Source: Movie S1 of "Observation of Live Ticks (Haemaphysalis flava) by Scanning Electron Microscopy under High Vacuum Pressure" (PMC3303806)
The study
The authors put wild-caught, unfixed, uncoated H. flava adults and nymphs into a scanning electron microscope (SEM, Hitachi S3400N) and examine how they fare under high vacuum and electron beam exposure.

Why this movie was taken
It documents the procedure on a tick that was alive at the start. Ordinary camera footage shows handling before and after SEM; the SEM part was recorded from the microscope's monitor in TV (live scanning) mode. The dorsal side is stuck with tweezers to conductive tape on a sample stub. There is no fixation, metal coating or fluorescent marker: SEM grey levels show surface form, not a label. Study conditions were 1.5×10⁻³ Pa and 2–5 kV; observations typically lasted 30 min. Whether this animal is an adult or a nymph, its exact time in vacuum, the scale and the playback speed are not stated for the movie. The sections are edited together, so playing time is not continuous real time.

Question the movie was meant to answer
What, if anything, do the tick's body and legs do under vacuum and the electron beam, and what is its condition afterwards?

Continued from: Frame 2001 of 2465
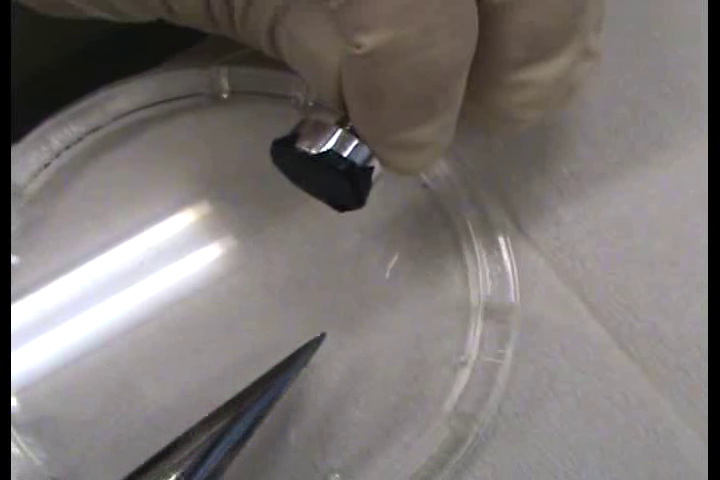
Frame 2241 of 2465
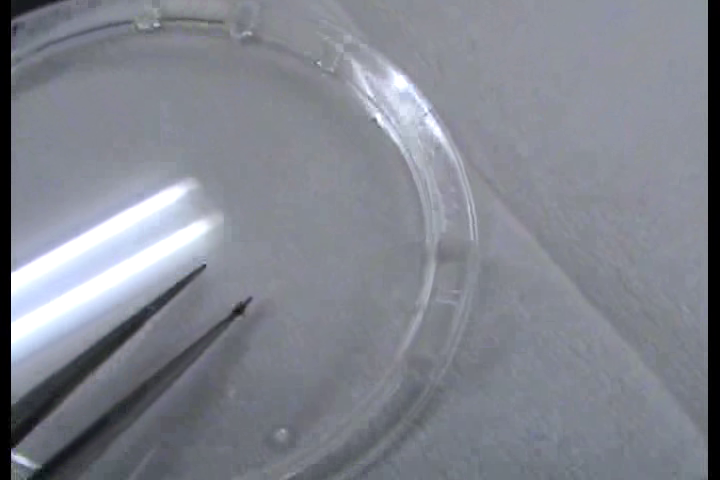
The tick is free of the tape and very probably moving on one arm of the tweezers. When the arms part again, the dark lump that had passed out of sight is at that arm's tip. At first it stays there as a compact body. Later, fine legs spread beside it, first on one side of the arm and then on the other, while the body changes from a flattened profile to a rounded, paler brown face and back to a dark one. These changes come within tens of frames while the bare tip beyond the animal keeps nearly the same length, so a turning body and stepping legs explain them better than the slowly tilting arm.

It is no longer pinched, yet it does not fall. Claws and foot pads, which ticks in general use to hold smooth surfaces, could be gripping the metal. Tape glue on the back could hold even a dead animal, but it would not readily let the body turn.

The lump sits at the tip at first and about half a body length further back along the arm later, with bare metal showing beyond it. That hints at a short crawl, which would mean coordinated legs bearing the body after vacuum. The shift is small, though, and the arm's changing angle could contribute. A longer walk along the arm would settle it.

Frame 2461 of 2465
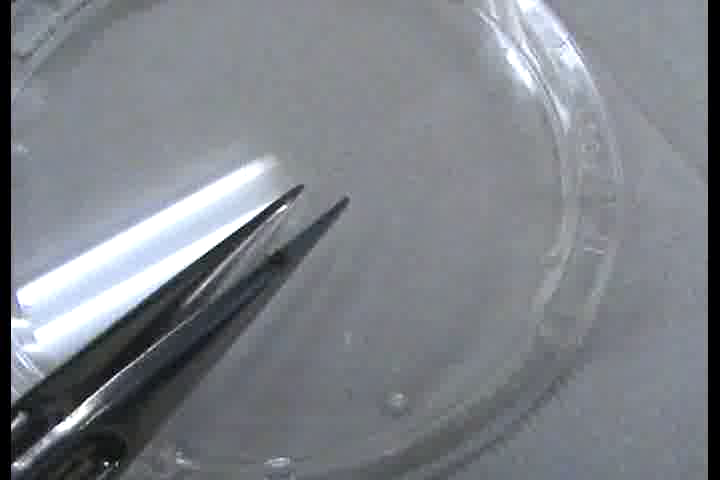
The tick is walking after its exposure to vacuum and the beam. It crawls steadily along the tweezer arm toward the hand, leaving an ever longer stretch of bare metal between its body and the tip. The distance keeps growing in one direction, far more than the arm's changing angle could explain, which confirms the short crawl suspected earlier and rules out a dead body held by glue.

Individual steps are not resolved, but sustained progress needs legs that alternately grip, release and swing, probably using claws and foot pads. Central nervous coordination, muscles, joint extension and attachment must therefore all still work, so any drying, oxygen debt or peeling injury was not disabling. Aerobic metabolism has probably resumed through the tracheae.

The direction may reflect climbing or attraction to the hand's warmth, but this is a guess. The edits hide recovery time, and walking does not exclude sensory-hair damage, water loss or later death.

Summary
A tick's legs depend on nerve-driven muscle and, at some joints, haemolymph pressure for extension; cuticle and closable spiracles limit water loss. Times are frame numbers because edits break real time.

The tick starts in air (1), is very probably stuck down on its back (by 121), and is handled beside the open chamber (131–336). From 341 it is under vacuum and beam, a little over 2 mm long by the monitor's scale and probably an adult, its body outline not grossly collapsed. It moves its legs, one hind leg hooking and reopening (341–651). It then folds and re-extends the legs of one flank and the hindmost leg of the other (651–961), and slows as two legs finish straightening (961–1011). At higher magnification, after an unknown interval in which one leg probably folded, two neighbouring legs nearly hold still, then flex abruptly (from about 1236); one later swings outward and stops while the other stays bent (about 1436–1506). Muscles and joints therefore still worked, probably on stored oxygen or anaerobic metabolism with enough retained water.

Back in air (1601), the tick is very probably pulled off the tape at about 1876 and rides on one tweezer arm. It turns with changing leg positions (about 2171–2241) and walks along that arm by 2461.

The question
Partly. The tick actively moves its legs under vacuum and beam: they shift, fold, re-extend, hold and flex again, on both flanks, while its body keeps its outline (341–1011 and 1016–1326). The swing at about 1436–1506 is weaker evidence, because charging could contribute. Afterwards the tick is alive and walks along the tweezers, the bare metal behind it growing about fivefold (2241–2456), assuming it is the same animal across the cuts.

The movie cannot show whether vacuum, beam, or being held on its back drives the movements, since no leg behaviour is resolved on the stub before pumping and there is no beam-off comparison. Exposure and recovery times, fine injury, water loss and later survival also remain unknown. In flour beetles, adults that survived SEM had shortened lives (PMC8569123), so walking does not rule out delayed harm.

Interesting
1. Leg movement comes in bouts separated by holds, clearest at ×60: about 220 quiet frames, then a flexion lasting about 60 (1016–1300), and another hold before the swing. This could be rest between righting attempts, beam irritation or oxygen limitation. The bouts are fairly certain; their cause is not. Test: score movement in mounted ticks in air, in vacuum with the beam blanked, and with the beam on.

2. Legs re-extend after folding (a hind leg within 341–651, both flanks within 651–961), suggesting that haemolymph pressure survives vacuum, perhaps behind closed spiracles. In insect larvae, an electron beam can also polymerise surface substances into a film that keeps gas and fluid in (PMC5383832); whether tick surface wax does anything similar is unknown. Re-extension is well supported; the mechanism is a guess, since muscle or charging could help. Test: weigh ticks before and after, film the spiracles, and compare live with freshly killed ticks, ticks whose spiracles are held open, and ticks given vacuum without beam.

3. One flank moves more than the other (341–1011), yet the quieter side still swings its front leg and folds and reopens its hindmost one. Those legs could be partly caught on tape, injured or differently driven. I am fairly sure of the asymmetry but not of its cause. Test: remount the same ticks with different tape contact, and compare each leg's movement and later gait.

